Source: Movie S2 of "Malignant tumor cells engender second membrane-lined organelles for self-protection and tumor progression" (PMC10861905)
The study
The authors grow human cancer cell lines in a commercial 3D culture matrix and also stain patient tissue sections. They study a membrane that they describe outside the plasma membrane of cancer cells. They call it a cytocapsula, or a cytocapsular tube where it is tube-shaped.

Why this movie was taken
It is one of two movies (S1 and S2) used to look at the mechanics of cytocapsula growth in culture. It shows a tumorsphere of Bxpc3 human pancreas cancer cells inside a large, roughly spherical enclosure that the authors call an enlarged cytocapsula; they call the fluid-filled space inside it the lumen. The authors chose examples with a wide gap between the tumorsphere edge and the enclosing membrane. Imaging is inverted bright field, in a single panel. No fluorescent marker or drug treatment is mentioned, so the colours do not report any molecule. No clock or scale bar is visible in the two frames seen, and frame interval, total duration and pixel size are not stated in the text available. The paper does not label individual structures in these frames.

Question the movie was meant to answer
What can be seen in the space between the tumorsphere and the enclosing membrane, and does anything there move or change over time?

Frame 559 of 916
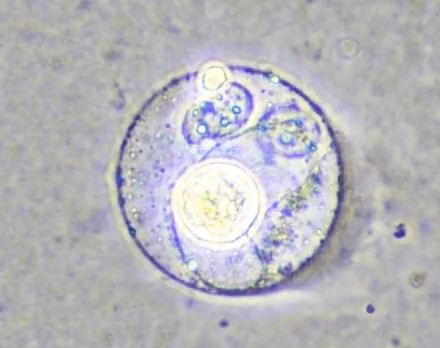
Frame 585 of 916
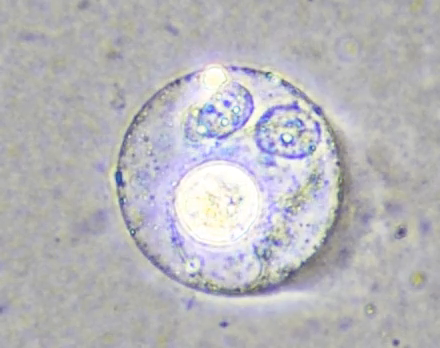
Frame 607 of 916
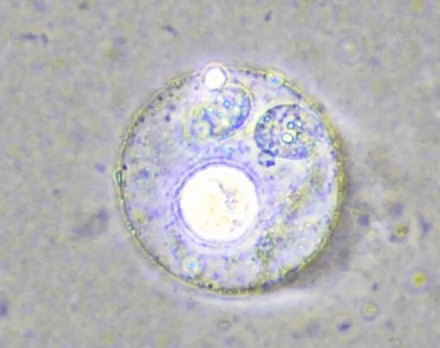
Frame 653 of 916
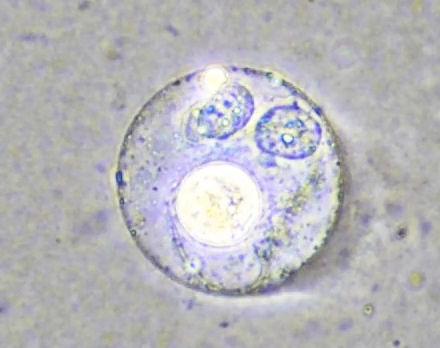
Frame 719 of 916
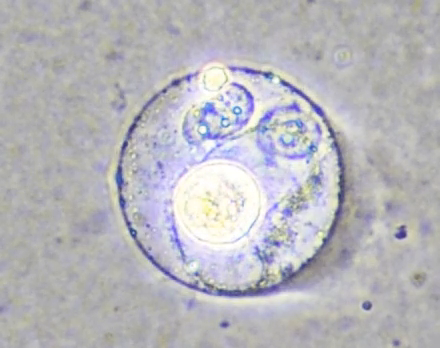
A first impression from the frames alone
The two inclusion-filled bodies resemble nuclei with nucleoli. Seen: both bodies have one smooth, closed oval outline, similar sizes (about a quarter to a third of the enclosure's diameter), and a few discrete round inclusions that stay in place through many focus passes, while granules outside jostle. The notes read them as vacuolated cells, remnants or multivesicular compartments. Known: nuclei in swollen or dying cells often stand out as smooth ovals with several refractile nucleoli, and nuclear contents hardly jostle. Inference: the enclosure could be one binucleate swollen cell or two joined cells, and the 'lumen' would then be dilute cytoplasm. This is a different reading of the whole structure. Round lipid-like inclusions in shed cells remain possible, and the brightest inclusions look strongly refractile for nucleoli.

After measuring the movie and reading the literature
Two rounded bodies are probably not nuclei
Two oval bodies inside one swollen tumour enclosure hold bright, fixed round specks, but similar specks also lie outside the bodies, so the bodies are more likely droplet-filled cells or cell remnants than nuclei with nucleoli, although no DNA stain exists to settle it.

What cannot be done comes first: no DNA or lipid stain exists for this object, so what the two bodies are is inferred from phase contrast in one enclosure.

The bodies are real. They reappear in place through several refocusings and measure about 13x8-9 and 13x11 um inside a 46 um enclosure, using the bar of Fig. S7A. The main bean inclusion wanders 0.13-0.24 px over ten saved frames, and its offset from a rim droplet varies by at most 0.8 px from frame 165 to 811. Normalised fluctuation is 0.10-0.12 in both bodies and 0.30-0.45 in the left lumen, where granules visibly move. The description therefore holds in the main, with limits. In the round body 21 of 76 tracked peaks moved more than 1 px, and in the bean 9 of 62; some of this may be tracker hopping. The right granule band fluctuates about as little as the bodies (0.09-0.13), so low motion does not mark a nucleus.

The inclusions speak against nucleoli without excluding them. A strict census of bright cores with closed dark rings gives 11: 6 in the bodies with contrast 71-102 and 5 outside with contrast 72-118. The ranges overlap. Nucleoli normally look like darker, low-contrast features in positive phase contrast (established knowledge). Behaviour through focus was matched for only one of three body inclusions tested. Both bodies also hold many small granules, and one has a bleb. Nuclei in Fig. 2A measure about 4-9 um by eye and cells 6-12 um, although bars in two figures may disagree. I favour droplet-laden cells or remnants at about 60%, and nuclei at about 15%. No inner nucleus is seen, which counts against my reading.

The paper names the bodies: Fig. S7 and the movie legend call them acellular cytocapsulas and the scheme draws them empty. They are not empty. The 4 cell-free rings in bright field in Fig. 1B are clear by comparison. A free 2 um sphere in water would move about 4 px in 0.8 s, so the main inclusion is embedded or attached; attachment to a capsule wall cannot be ruled out.

Movie S1 and its Fig. S6 show no such body in the gap, so this is 0 of 1 other movies. Oncosis and entosis are known routes to swollen cells or large vacuoles, but neither is tested here. The remaining point is narrow: one supplementary label does not fit what the movie shows.

An earlier zone-placement error was found and corrected in a check.

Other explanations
1. Nuclei with nucleoli of one swollen binucleate cell or two joined cells: about 15%. For: 2 of 2 similar ovals, closed outlines, little motion, no visible inner nucleus; necrotic cells have translucent cytoplasm and nuclei that persist (PMC3513597). Against: 6 high-contrast inclusions overlap 5 objects outside the bodies, many small granules, bleb, size. Low motion does not discriminate, since the granule band is similar. Missing test: DNA stain.
2. Authors' reading, ecellulated (empty) cytocapsulas: about 12%. For: labelled ECC in Fig. S7A. Against: drawn empty in Fig. S7C, yet both are packed; the 4 rings without a cell that I count by eye in the bright-field panel of Fig. 1B are clear, as are the 2 in Fig. S1B, which is fluorescence only and could not show droplets. A free 2 um sphere in water would move about 4 px in 0.8 s, the main inclusion moves 0.13-0.24 px. Debris stuck to a capsule wall or in gel would rescue this reading. Missing test: membrane and DNA stain of this object.
3. Vacuolar or multivesicular compartments of a giant or cell-in-cell host: about 12%. For: BxPC-3 forms entotic cells with a large vacuole (PMC7563411). Against: the host nucleus there is crescent-shaped.
4. Focus or display artefact: under 1%; bodies reappear in place. Focus does explain why one body fades as the other sharpens.

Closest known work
Nearest: PMC10861905 (source, opened): same two bodies, called empty cytocapsulas. Left as new: they are not empty, their main inclusion is nearly fixed, and similar bright objects lie outside.
PMC3513597 (opened, passages): necrotic swelling, translucent cytoplasm, persistent nuclei; general biology, not this object.
PMC7563411 (opened, passages): BxPC-3 entosis with large vacuole and crescent host nucleus; same line, different geometry.
PMC11169520 (opened, passages): quantitative phase imaging detects both nucleoli and lipid droplets without dye; differs in using calibrated phase, which this movie lacks.
PMC8021159 (opened, passages): lipid droplets delay light more than cytosol, but label-free identification has low specificity.
PMC6347595 (abstract only): massive vacuolization in dying cancer cells.
My two cytocapsula searches returned no paper that questions these bodies; that is a limited search.

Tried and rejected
Error found on checking: checks placed the enclosure centre about 30 px too low, so their lumen, band, rim and background zones are void, as is the census in a check, which missed the rim and bottom droplets. The body zones and named inclusions were placed directly on the image and stand. All zone comparisons now come from a check, whose zones were drawn on a frame and checked. The enclosure fit in a check hit its search limit and is discarded. A check crashed partway. The sd/gradient ratio put the bodies slightly below background and is not used. Low motion as proof of nuclei was rejected because the granule band is similar. The bean's double contour as an inner nucleus is not claimed; tilt or defocus could give it. The common-focus-axis test supported similarity for one of three body inclusions only. The inclusion contrasts are selected for bright objects and are not matched for depth.

